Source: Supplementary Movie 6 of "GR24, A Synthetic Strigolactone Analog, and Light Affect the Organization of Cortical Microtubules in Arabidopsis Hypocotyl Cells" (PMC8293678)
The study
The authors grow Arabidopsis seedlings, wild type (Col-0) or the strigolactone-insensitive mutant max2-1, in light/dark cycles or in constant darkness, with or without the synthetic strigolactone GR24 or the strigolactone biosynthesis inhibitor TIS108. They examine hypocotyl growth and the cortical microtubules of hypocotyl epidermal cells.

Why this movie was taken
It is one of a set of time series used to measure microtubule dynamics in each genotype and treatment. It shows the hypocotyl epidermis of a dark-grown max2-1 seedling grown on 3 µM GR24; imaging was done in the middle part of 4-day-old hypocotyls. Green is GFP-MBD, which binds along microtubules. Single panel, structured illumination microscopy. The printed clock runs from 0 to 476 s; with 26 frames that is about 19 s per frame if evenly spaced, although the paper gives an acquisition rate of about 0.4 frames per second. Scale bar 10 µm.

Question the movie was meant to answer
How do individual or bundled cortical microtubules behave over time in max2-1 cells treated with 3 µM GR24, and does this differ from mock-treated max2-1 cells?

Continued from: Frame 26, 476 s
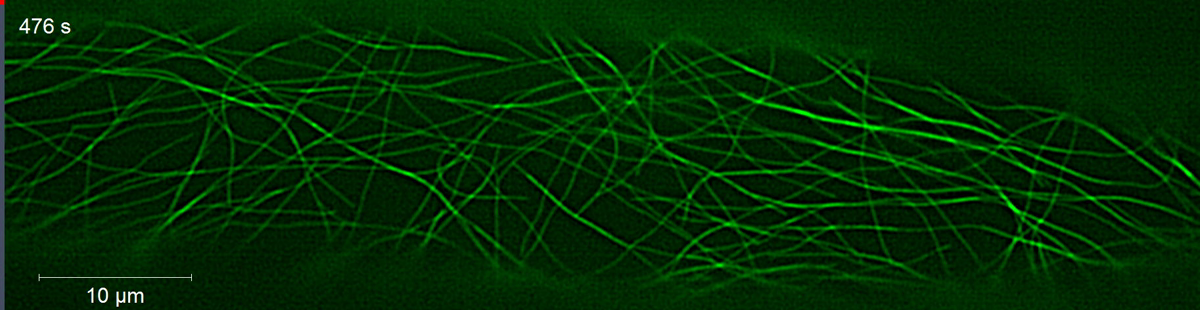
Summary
The cortical array of this max2-1 hypocotyl cell pairs persistent bundled routes with rapidly exchanging polymers. GFP-MBD marks a net-like array of mainly lengthwise and oblique tracks at 0 s, and nearly all strong routes are still recognisable at the end. Within them, microtubules behave as expected for dynamic instability. Thin ends grow at about 2–5 µm/min (134–191 s, 228–266 s, 419–438 s), while others shorten at 7 to more than 16 µm/min (57–95 s, 266–285 s, 343–361 s) and some barely move. Rescue is directly visible: two ends that had just shortened regrow along their old lines (95–191 s, 285–343 s). Growing ends often cross other microtubules without turning (191–210 s, 419–438 s), which helps keep the array net-like, but one disappears after reaching a bundle (305–324 s). Bundles also lose members piecemeal. Stretches of about 2–5 µm fall to roughly half their signal while a thinner track remains (134–172 s, 191–210 s, 381–419 s, 457–476 s), so crosslinking probably preserves the route without stabilising every polymer. Depolymerisation after catastrophe fits these losses best. Katanin severing could have started some, but no cut was resolved.

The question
The movie answers the first part: single polymers in this GR24-treated max2-1 cell grow, shrink, pause and are rescued, while bundles keep their paths yet gain or lose members (95–115 s, 381–419 s). There is no array-wide depolymerisation or reorientation between 0 s and 476 s. The comparison needs the paper's mock-treated max2-1 movie, taken at the same interval. Lasting polymer losses per area are similar there, so a large GR24 effect on disassembly is not evident; fewer gains are detected in the mock cell, but that count depends on contrast. The arrays differ more in order. On a scale where 1 is perfectly parallel, this cell scores 0.54–0.60 and the mock cell 0.86; the max2-1 cell on 25 µM GR24 scores about 0.95. Order therefore does not fall with dose, and cell-to-cell variation could explain the difference. With one cell per condition, a MAX2-independent GR24 effect is neither shown nor excluded. Sampling every 19 s misses brief events and underestimates fast shrinkage. GFP-MBD may itself alter dynamics; growth here is slower than the 6 µm/min used to model dark-grown hypocotyl arrays (PMC10095967).

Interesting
First, bundles thin in single steps while their tracks survive. The strong mid-cell lengthwise bundle loses about half its signal over one stretch at 285–305 s and over another at 343–361 s, and stays weak to 476 s. Surviving members could act as templates that preserve array memory. I am fairly sure of the thinning, less of the mechanism; faster two-colour imaging of tubulin and MAP65, with mutants, could test it.

Second, several fan-like convergence sites, near mid-cell and toward the tapering side, persist from 0 to 476 s. They could be repeated nucleation sites or stable crosslinked junctions. Their persistence is clear, their cause a guess; imaging γ-tubulin complex proteins and plus-end marker EB1 would separate these.

Third, curved microtubules outline a ring about 3 µm wide at mid-cell. Its lower arc, about 5 µm long, appears between 419 and 438 s, too fast for the growth seen elsewhere, just as a neighbouring growing end vanishes. A weakly anchored end probably swung round, as described in wild-type Arabidopsis (PMC4715342). I am sure of the sudden appearance and moderately confident of the swing; faster imaging, with the anchoring mutant clasp-1 and a marker other than GFP-MBD, would test it.

